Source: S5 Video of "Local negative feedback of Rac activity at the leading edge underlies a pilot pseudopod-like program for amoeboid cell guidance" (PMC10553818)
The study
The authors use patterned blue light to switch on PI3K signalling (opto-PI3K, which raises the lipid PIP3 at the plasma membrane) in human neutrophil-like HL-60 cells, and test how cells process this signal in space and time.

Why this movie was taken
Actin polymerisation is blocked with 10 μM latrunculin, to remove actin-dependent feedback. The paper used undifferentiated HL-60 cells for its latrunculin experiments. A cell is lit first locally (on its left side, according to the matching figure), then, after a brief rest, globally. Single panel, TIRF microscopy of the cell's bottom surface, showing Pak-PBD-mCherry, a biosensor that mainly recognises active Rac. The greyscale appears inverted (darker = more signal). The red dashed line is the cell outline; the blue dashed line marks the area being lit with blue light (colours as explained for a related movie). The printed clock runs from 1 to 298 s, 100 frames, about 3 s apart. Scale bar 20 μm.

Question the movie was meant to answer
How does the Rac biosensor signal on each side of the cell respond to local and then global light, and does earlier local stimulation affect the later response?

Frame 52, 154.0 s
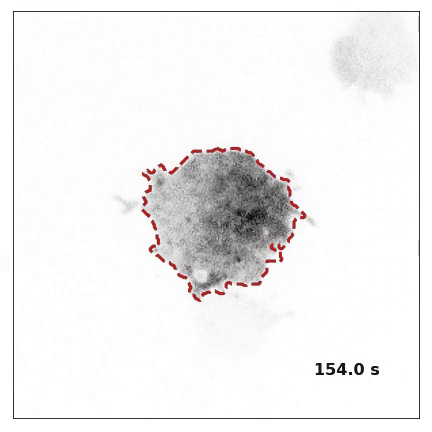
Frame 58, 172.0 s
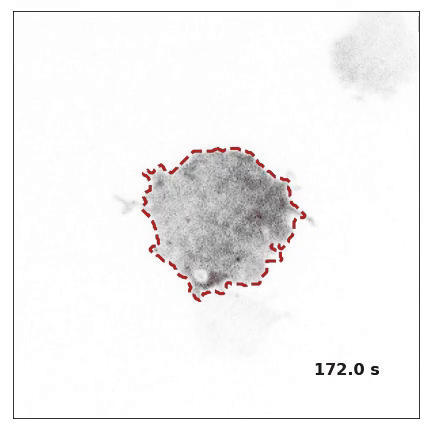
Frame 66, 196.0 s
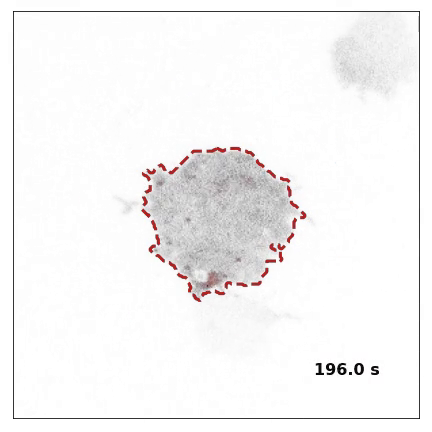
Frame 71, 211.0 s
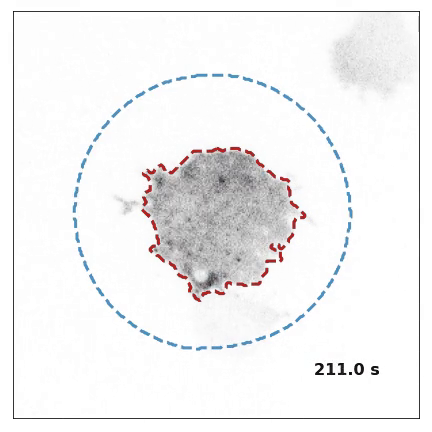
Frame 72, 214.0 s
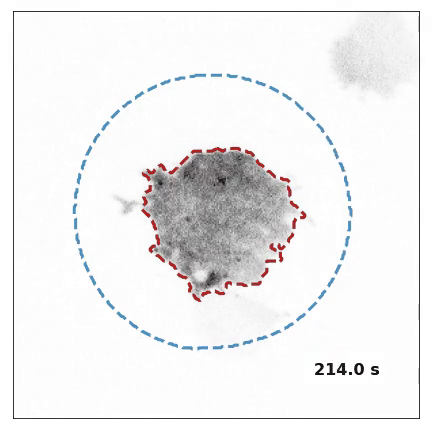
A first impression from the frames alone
Memory follows where light fell, not where Rac had been active. Seen: at 49-76 s the upper margin and the membrane just inside mid-cell, both outside the zone, carried as much Pak-PBD as the lit membrane. Under global light (214-259 s) these regions respond strongly, while the former zone stays weak. Inference: if the restraint were produced simply by active Rac, the upper margin should also be weak. The restraint may instead be made by PI3K or PIP3 at short range, may need a longer exposure than the upper margin's shorter Rac episode, or may reflect fatigue of the light-driven recruitment. It bears directly on what the inhibitor senses.

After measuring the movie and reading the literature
Equal earlier Rac, unequal later Rac response
In the one cell that could be tested, neighbouring membrane patches with equally strong Rac signals in a first, local light pulse responded differently to a second, whole-cell pulse: the heart of the lit spot stayed weak for about a minute while its surroundings responded almost normally, but the paper draws the lit spot at two sizes, so whether this border is that of the light is untested.

The decisive tests are missing: no light profile, no PIP3 image and no second cell for this protocol among the movies. The one partial check of the light boundary went against the claim. Fig 3D shows the same cell, mirrored, with a concentric light circle about 1.57 times wider (by eye). By that outline, membrane that the movie places outside the light was inside it.

Opto-PI3K raises PIP3, which turns on Rac. In latrunculin-treated cells Rac rises, falls, and a stimulated patch answers a later pulse less well. The paper attributes this to a local inhibitor made in response to Rac. The first reader asked whether the weak patch matches where Rac had been active or where light had been.

The contrast is real in this one cell. In the first pulse the drawn zone, the band inside mid-cell and the upper margin reached similar Rac signals (peaks 211-217, 206, 201). Under global light they parted: zone 1.9-2.1 fold, inner band 2.96, upper margin 2.74, never-lit far side 3.23. Small blocks matched on earlier peak, integrated and late Rac differed, 1.77 against 2.66 fold, in 17 of 17 pairs, though these are correlated and reuse 10 outside blocks. A shorter Rac episode may explain the upper margin, but not the inner band. Clipping and display gamma do not explain it.

Several measurements go against a light-shaped memory. Left-right position predicts the second response better than the drawn zone does (r -0.74 against -0.58). The lower-right margin was weak without having been in the circle, with the same ratio to the upper margin in both pulses, suggesting poor local responsiveness. The shadow is a ramp without a step. It fades by the last frames.

So Rac level alone does not predict the memory here; what does is untested. Rac can spread beyond PIP3: S1 Video, one cell, shows this by 40-60 s but not at 20-38 s, and the half-cell means of Fig 3C agree. Fatigue of recruitment is unlikely, since population PIP3 is not biased in the second pulse. A purely PIP3-made inhibitor conflicts with EHT1864. I favour, weakly, a restraint needing strong PI3K input as well as Rac signalling.

The paper plots halves only. The later model (PMC12874148) makes the inhibitor from Rac, finds it spreads more slowly than Rac, and needs PIP3 dynamics. What is left as new is the sub-cellular mismatch. The 23 cells behind Fig 3D, with PIP3 and light images, could settle it.

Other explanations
1. Graded input around a blurred spot with a steep or threshold memory (about 30%; overlaps the best explanation). For: two outlines, both circles about 3 um larger in the figure, as if cut at a different level; PIP3 passes the drawn edge in S1 (half-fall about 1 um outside); smooth ramp. Against: nothing decisive. Untested: no light or PIP3 channel.

2. Regional responsiveness or TIRF contact (about 20%). For: left-right position is the best single predictor (r -0.74); lower/upper ratio at +/-90 deg is 0.63 in both pulses (44/70, 66/105); within the zone both pulses rise together. Against: the zone gave the strongest pulse-1 response; the inner band lies on the spot axis; fold-normalisation leaves the effect.

3. iLID fatigue or a smaller PIP3 step (about 5%). Against: no PIP3 bias to the unlit side in phase IV (Fig 3D, n=23); near-full second PIP3 responses in S8B. For: residual PIP3 polarity at the start of phase IV (Fig 3D) makes the step smaller; no PIP3 channel for this cell.

4. Rac-driven local inhibitor alone (about 5%). For: a 1D toy model with only this still gave a deeper shadow in the zone than beside it (zone/far 0.52, inner/far 0.73), and EHT1864 supports Rac dependence. Against: pulse-1 inner/zone was then 0.34, not about 1; 0 of 32 settings matched, including the PIP3-driven ones, so the toy discriminates little.

5. Clipping, drift, bleaching: not enough alone.

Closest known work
Nearest: PMC10553818 (source; opened). Same experiment; half-cell memory, local Rac-dependent inhibitor. Left as new: the sub-cellular mismatch between earlier Rac and later response, in one cell.
PMC12874148 (iScience 2026, models of these data; opened, long stretches read). Inhibitor made in proportion to active Rac, fitted diffusion 0.14-0.47 of active Rac; a Rac-inhibitor model alone failed for local-to-global turning and PIP3 dynamics were added. Same: inhibitor more local than Rac; PIP3 history matters. Differs: 1D edge, motile cells for the spatial fits, no matched comparison in what I read. It makes a restraint narrower than Rac partly expected.
PMC4272253 and PMC6432713 (Dictyostelium; search abstracts only, not opened): different systems, no lit-patch memory in the abstract.

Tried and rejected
First cell mask failed (7 px), remade; first S1 mask failed, remade. The drawn circle as the secure light boundary: rejected after Fig 3D. 'Shorter Rac episode explains the sparing': possible for the upper margin (78 v 105-135 s), not for the inner band (111 s). 'All weak pulse-2 areas had been lit': false, lower-right margin. 'Zone flag is the best predictor': false, left-right position is. Toy reaction-diffusion model: 0 of 32 settings matched. S6 Video: moving, reshaping cell. An exact overlay of the figure's circle on the movie was not done; its size is by eye.

